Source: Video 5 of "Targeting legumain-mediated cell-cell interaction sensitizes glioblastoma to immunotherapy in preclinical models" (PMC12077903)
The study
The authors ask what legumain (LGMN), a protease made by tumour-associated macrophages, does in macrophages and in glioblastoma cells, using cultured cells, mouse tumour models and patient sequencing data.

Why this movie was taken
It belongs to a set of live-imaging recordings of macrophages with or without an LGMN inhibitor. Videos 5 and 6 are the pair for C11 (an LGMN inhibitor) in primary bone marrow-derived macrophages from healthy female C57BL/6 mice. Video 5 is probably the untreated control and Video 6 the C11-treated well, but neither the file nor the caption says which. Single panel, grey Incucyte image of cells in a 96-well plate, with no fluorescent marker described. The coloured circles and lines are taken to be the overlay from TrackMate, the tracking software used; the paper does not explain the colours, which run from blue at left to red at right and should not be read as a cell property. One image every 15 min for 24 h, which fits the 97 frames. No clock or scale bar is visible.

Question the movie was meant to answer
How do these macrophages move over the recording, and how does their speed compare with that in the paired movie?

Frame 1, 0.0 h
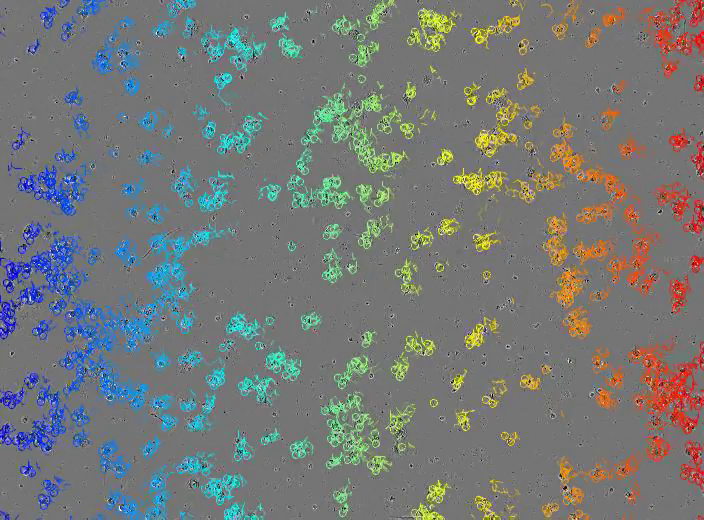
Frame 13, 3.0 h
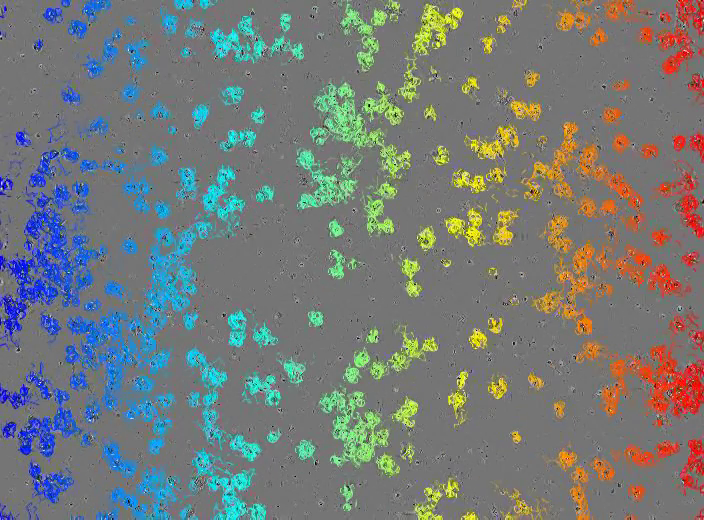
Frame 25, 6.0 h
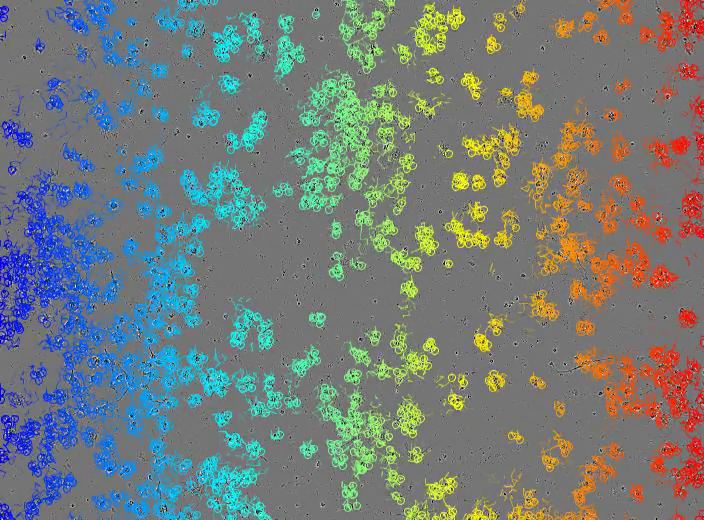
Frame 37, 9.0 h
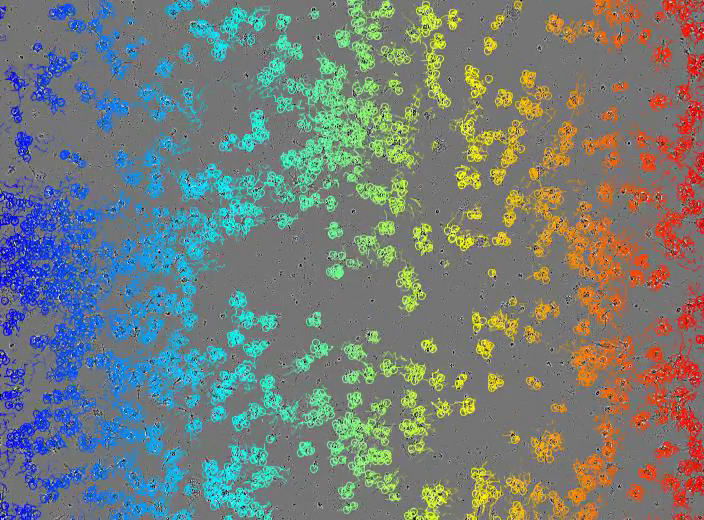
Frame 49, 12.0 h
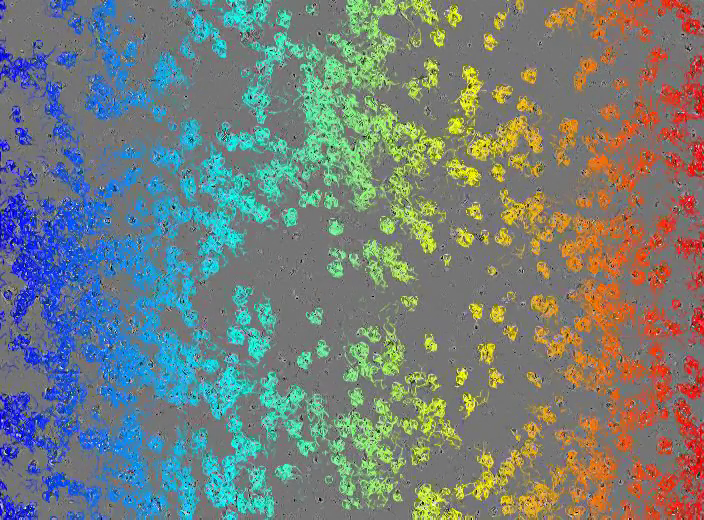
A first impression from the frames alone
Macrophage signal is gained next to existing macrophages while the large bare area stays nearly empty for about 15 h. Seen: tracked area rises steeply across populated ground from 0 to 15 h, but the interior of the large bare area gains very little until its margins move in after about 16 h. Inference: uniform landing from the medium or a uniform detection change should also have marked bodies there, so neither is enough alone. The gain seems to depend on neighbours or on local ground. Candidates are settling cells that stick to macrophages or conditioned surface, attraction of crawlers, local division, a non-permissive patch of plastic, or extra spots per body in crowds. It matters because a drug acting on attachment would change density, and through it apparent speed.

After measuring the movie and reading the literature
Macrophage-marked area grows mostly beside existing macrophages
In this dish only 6 new macrophage bodies appeared alone on open ground in about 15 hours, where even landing would have given up to about 84, so the marked area grows mostly beside cells already there and the widest empty patch fills slowly.

What could not be tested comes first. With only a tracking overlay, I cannot tell crawling from division, or from settling cells that stick beside neighbours. The claim is about where marked area appears, not why.

The first reader saw marked macrophages increase across populated ground while a large bare area stays nearly empty for about 15 hours. This is partly confirmed. Coverage tripled from 0.141 to 0.422 by frame 61, while the core of the bare area went from 0 to 0.126. Closure is gradual: the largest empty radius is 56 px at frame 1, 45 at frame 33 and 35 at frame 61, so the margins moved well before 16 hours.

The main test is where new bodies first appear. Using only strong current colour, 6 persistent bodies appeared away from neighbours in Video 5, against 84 if all area gain were bodies landing evenly; 27 of 27 injected bodies were found. Video 6 gave 3 against about 28, and Video 7 gave 3 against about 77. These expectations are upper figures, because several rings per body and track lines inflate area. Even landing is still unlikely as the main source in these three movies.

The claim that gain needs neighbours or special ground is weaker. Gain follows starting density only early; by 15 hours, tiles that began empty gained 0.37-0.46 against 0.33 in the most crowded. Coverage falls with distance from existing bodies and the fall flattens with time. Pictures show margins and single bodies entering. I favour short-range spread from attached cells, at about 65%.

Several measurements count against that. A simple spread model over-predicts the hole (0.407 against 0.229 at frame 61), is no better than even gain by frames 53-61, and over-predicts the Video 7 hole as well. At matched distance the hole lags other gaps in every bin until about 12.5 hours. It then matches them near its margin, but still lags beyond 20 px (0.076 against 0.249, frames 51-67). Poorer ground, a sparse rim, or cells holding together could contribute. Dark specks in the hole, probably debris, are denser there than elsewhere (28 against 18 per 10,000 px).

The paper plots only speed for this experiment (Supplemental Figure 1 I and J). Clustered spreading is a known kind of behaviour. One practical note: paired movies start at about twofold different coverage; whether that changes tracked speed was not tested.

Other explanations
1. Uniform settling from medium as main source: 6 seen vs up to 84 expected; under 5%.
2. Settling cells that stick only beside macrophages: not tested, would look like local growth; about 8%.
3. Poorer ground or a sparse rim at this hole: for, the matched-distance lag and over-prediction; against, the hole does fill, and a Video 7 gap persists likewise. As a contributor about 30%, as sole cause about 7%.
4. Attraction or cohesion holding cells near neighbours: not tested; long-lived gaps in both movies are compatible, but empty tiles gaining as much as crowded ones by 15 h goes against a strong form; about 10%.
5. Overlay inflation (rings, track lines, stage jumps): real and inflates the rise. Isolated-body area varied between medians of 139 and 200 px without steady rise (146 at frame 1, 164 at 61, but only 27 isolated bodies left of 84). As sole cause about 7%.
6. Untracked cells already in the hole: 37 small dark specks keep much of their arrangement over frames 1-24 (block correlation 0.44; only 0.07-0.14 with later blocks). They are denser in the hole than elsewhere (28 vs 18 per 10,000 px). Probably debris, identity untested; about 3%.

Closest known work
PMC4100022 (opened in passages), nearest opened: spreading melanoma cells in a barrier assay plus random-walk models of motility, adhesion and proliferation; states that strong adhesion or rapid proliferation can cluster cells. Same: the general explanation of local spread and clustering. Differs: melanoma cells, which stayed near-uniform. Left as new: only the instance in BMDM wells (births away from neighbours 12 in three movies), no new mechanism.
PMC4756733 (abstract only): neighbour-dependent movement bias creates spatial structure.
PMC3653827 (abstract only): time-lapse of BMDM migration with MMP10 silencing; abstract shows nothing on gap filling.
PMC12077903 (source, passages): speed only.

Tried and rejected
A first birth detector (1 persistent birth in Video 5, 5 in Video 7) was dropped because track lines appear before a body arrives and so hide births; its positive control did not copy that. Replaced by strong colour only. Ring counting (503, 657, 629, 1038, 1346, 1194, 1482 peaks) missed many rings and is not used. The late drop in coverage was not interpreted. The colour threshold was corrected for paler colours from a check on; the coverage figures of checks are uncorrected. The blur-and-grow model failed to predict the holes.

